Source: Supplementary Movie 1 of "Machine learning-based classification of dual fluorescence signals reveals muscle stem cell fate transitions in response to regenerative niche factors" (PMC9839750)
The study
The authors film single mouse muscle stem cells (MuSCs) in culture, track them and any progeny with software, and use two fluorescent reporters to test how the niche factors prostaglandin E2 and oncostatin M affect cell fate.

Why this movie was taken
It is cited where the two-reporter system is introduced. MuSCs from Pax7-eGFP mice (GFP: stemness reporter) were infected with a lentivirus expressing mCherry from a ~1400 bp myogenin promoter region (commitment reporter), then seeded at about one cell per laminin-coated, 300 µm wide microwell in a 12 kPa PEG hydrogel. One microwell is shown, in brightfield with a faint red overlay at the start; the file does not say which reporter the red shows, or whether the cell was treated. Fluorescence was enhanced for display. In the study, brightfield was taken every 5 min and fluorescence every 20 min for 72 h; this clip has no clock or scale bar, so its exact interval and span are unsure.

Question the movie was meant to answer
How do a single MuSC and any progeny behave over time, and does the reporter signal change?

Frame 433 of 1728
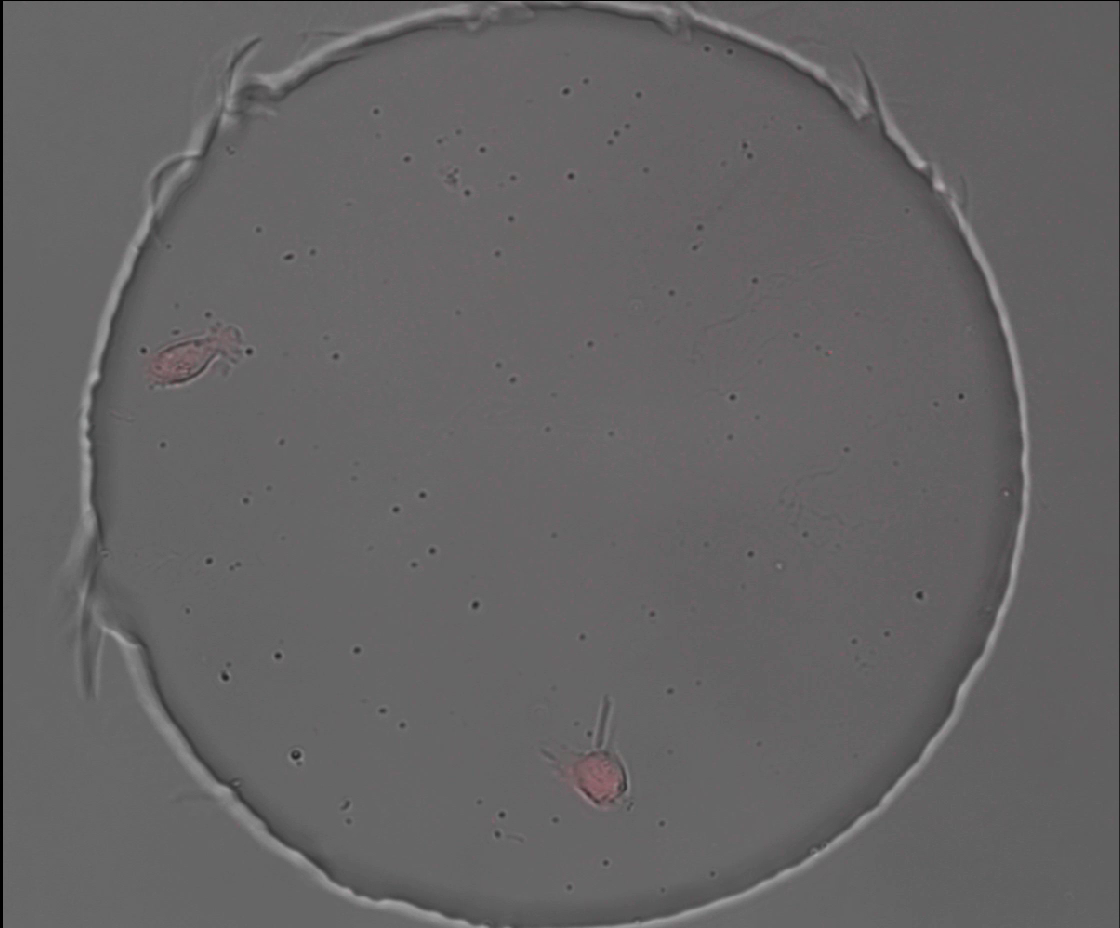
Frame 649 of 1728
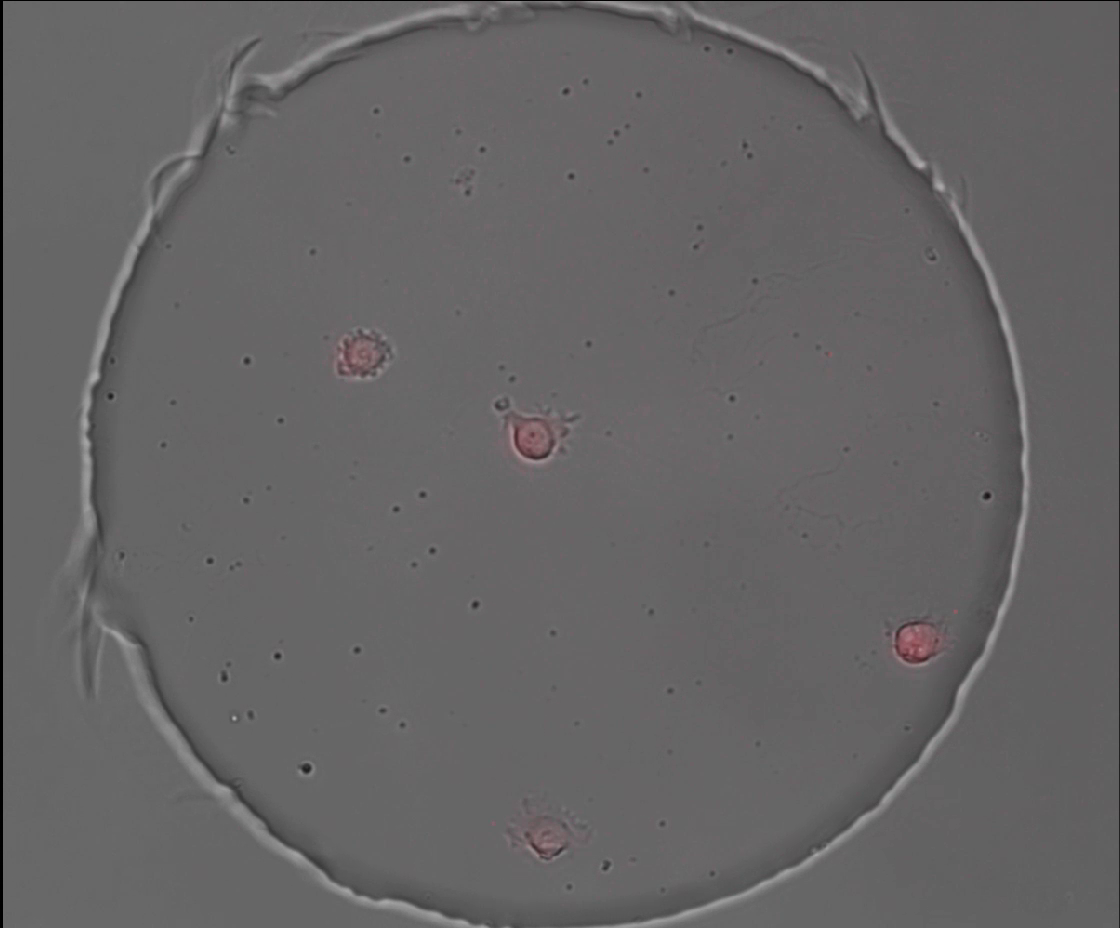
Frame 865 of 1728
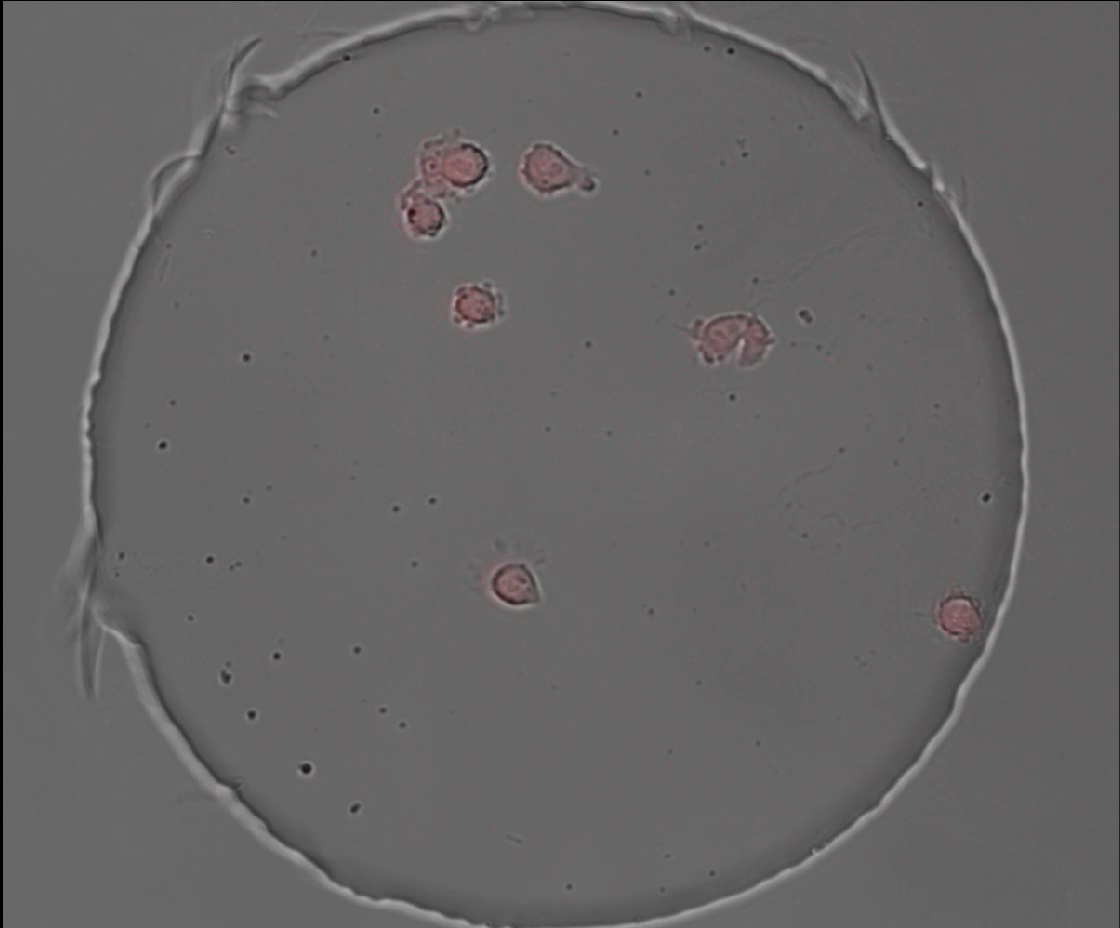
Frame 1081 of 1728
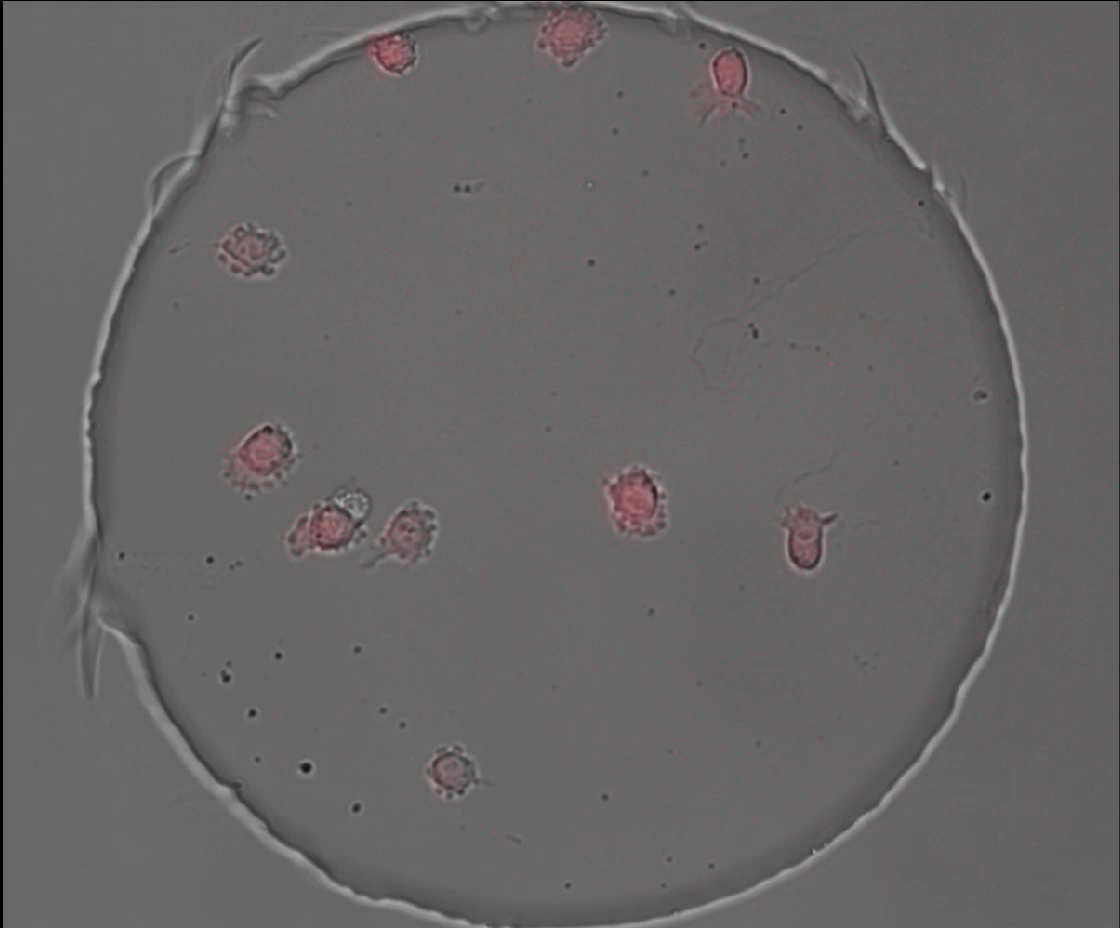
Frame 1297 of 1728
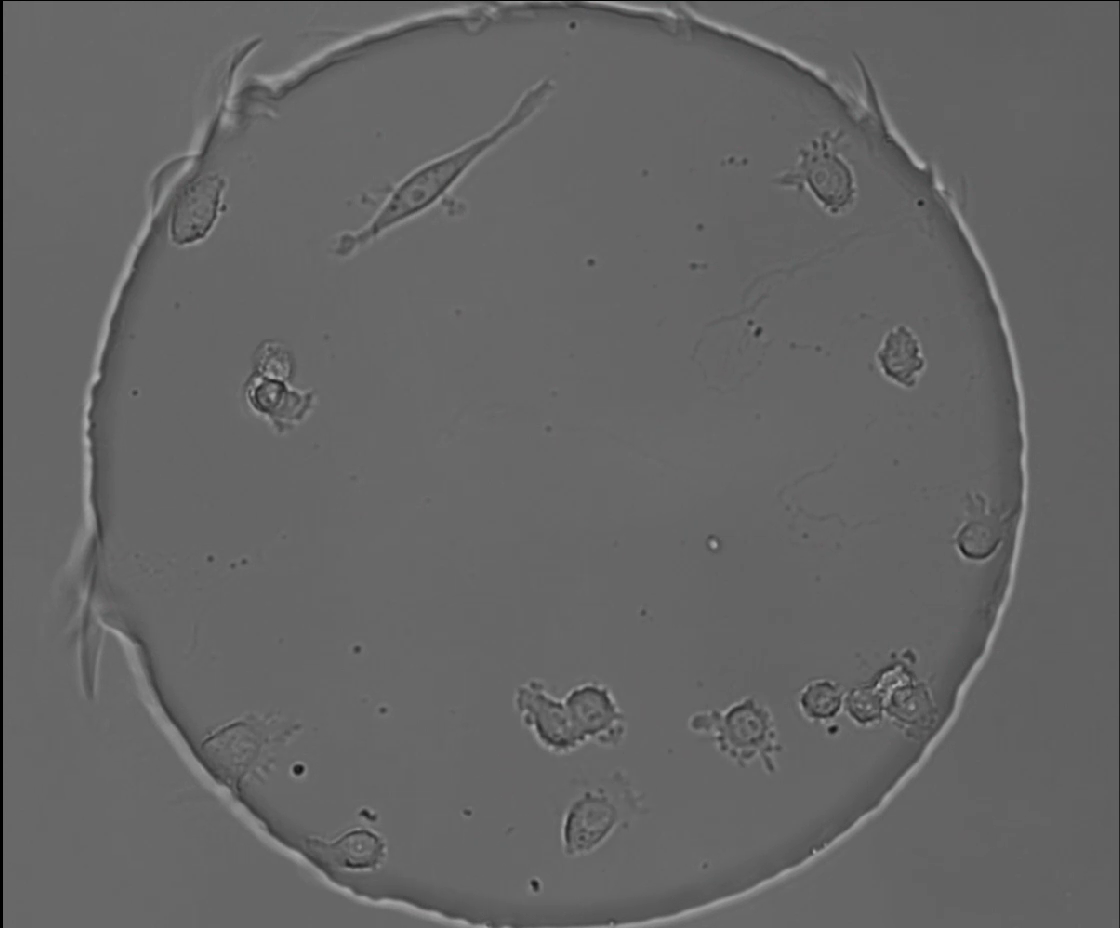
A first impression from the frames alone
Every cell in a still-dividing clone carries one reporter signal, with no lasting bright or dim lineage and no sustained second signal. Seen: the same displayed signal is in essentially all cells at 433, 649, 865, 936, 986, 1081, 1513, 1537, 1577 and 1609. It is present in a newborn pair (986) and in a rounded, probably mitotic cell (1537). It becomes more obvious after the first division and is maintained while cell number rises several-fold, so dilution is being offset by synthesis. The field-wide haze is stronger at 1, 50 and 217 than later, so part of the rise could come from display scaling. Known: myogenin normally accompanies cell-cycle exit, and Pax7 marks stemness. Inference: if this is the myogenin-promoter reporter, the short promoter is active in cycling cells (leak, stable mCherry persisting, or a reversible primed state) and Pax7-eGFP is below display threshold. If it is the Pax7 reporter, commitment never visibly switched on. In either case the expected opposition of the two reporters is absent here.

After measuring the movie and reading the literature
Red commitment reporter glows in dividing muscle cells
In one filmed clone of mouse muscle stem cells, nearly every live cell we could measure carries a red, probably commitment-reporter, signal while the clone keeps dividing, but one branch of the family stays brighter than the other, and the paper already plots such a graded signal.

Muscle stem cells are expected to lose Pax7 and gain myogenin as they leave the cell cycle. The first reader saw one red signal in every cell of a dividing clone, no second signal, and no lasting bright or dim lineage. The decisive tests (raw channels, an uninfected clone, myogenin and EdU staining) cannot be run from this file, so the cause stays untested.

The first part largely holds, up to frame 1001. About 242 of 248 cell-object observations are red, against 0 of 495 in brightfield-only frames. They are repeated looks at a few cells of one clone. 'Every cell' is too strong: a thin first daughter was at background at 136-145, a pale object at 985 was unlabelled, and two fluorescence slots are blank. After 1001 nearly all cells look red, but negatives were not counted. Summed red rises about tenfold from 73 to 937. If display gain was constant, synthesis offset dilution; background red fell over the same period, so I cannot exclude a display contribution.

No green cells appear, apart from one granular red/yellow object at 1609, although the same test finds green plainly in Movies 2 and 3. Weak green could be hidden under red. So 0 of 2 sister movies share the single-signal pattern, and absence of visible green is not absence of Pax7.

The third part fails. One of two cells at 265-448 is brighter in 14 of 14 paired frames, and at 592-721 the two bright-branch cells exceed both dim-branch cells in 9 of 9 checked frames (8 of 9 per pixel). Against an inherited state: the first daughters were equal on average, their contact at 241 was not traced through, the gap narrows, brightness depends on position, and some links were judged from stills. This is one pair of branches.

The likeliest reading is myogenin-promoter mCherry, inherited as a provirus, graded or leaky, with stable protein. The colours of Fig. 2d and Movies 2-3 support the identity. Against leak, Movie 2's cells are only faintly red for most of the film. The nearest independent paper I opened, PMC7890983, found that a third of myogenin-reporter-positive cells divide, at most once; red through several doublings suggests a looser reporter, but this is inference.

The paper already calls its signals a continuum and plots a clone whose progeny all carry a rising signal while dividing. What remains is the missing green in one clip and a single uneven pair of branches. Interest is low.

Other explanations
1. True early myogenin in cells that keep dividing (about 17%). For: PMC7890983, about a third of MYOG+ cells divide. Against: none there divided more than once, whereas red here lasts over several doublings. Supp. Fig. 5 co-staining is after differentiation, so does not decide.
2. Autofluorescence or bleed-through (about 13%). For: weak early signal, no uninfected clone, faint red in nearly all cells. Against: pale unlabelled object at 985; paper reports no mCherry-channel autofluorescence (said of the medium background) and dark sham cells.
3. Display scaling alone (about 5%). For: fluorescence enhanced and frame averages shifted to a fit; background red falls as cell red rises. Against: cells differ within the same frame; adding a constant cannot create cell contrast. It may still explain part of the rise.
4. Red is pseudo-coloured Pax7-eGFP (about 5%). Against: colours of Movies 2-3.
Missing green: below threshold, lost before filming, hidden by the red blend, or layer omitted. I cannot separate these.
Branch difference: illumination or position, cell shape, cell size, or protein inheritance are all open.

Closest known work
PMC9839750 (source, opened): same assay; already plots graded, rising reporter signal in all progeny of a dividing clone, and trees with unequal branches. Left over: the missing green in Movie 1, which is not a biological result.
PMC7890983 (opened by keyword passages): nearest independent paper. Pax7-nGFP; Myog-ntdTomato primary myoblasts, live imaging 48 h; about one third of MYOG+ cells divide, at most once. Same: myogenin-reporter-positive cells divide. Differs: endogenous knock-in, differentiation culture, one division only. Left over: reporter signal through several doublings, which may be reporter leak.
Andres and Walsh 1996: not opened, seen as cited in PMC7890983 (MYOG+ cells can replicate DNA).
PMC4920144: abstract opening only; zebrafish Pax7+ cells accumulate Myogenin before losing Pax7.

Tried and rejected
Whole-frame red statistics gave only the frame schedule. First BF segmentation included debris and failed in Movie 3; green was retested without segmentation. Automatic tracks suggested cells gaining and losing red at 616-625; stills show a swap at 619-622, so switching was rejected. Position as sole cause of the branch difference: contributes (r 0.50), but near neighbours at 616 differ 73k to 37k. I dropped my earlier wording that the difference was set at the first division: the first daughters were equal on average. Not possible here: raw-channel quantification, uninfected control, position-corrected lineage model, lineage test after frame 760 (cells merge and meet the rim).

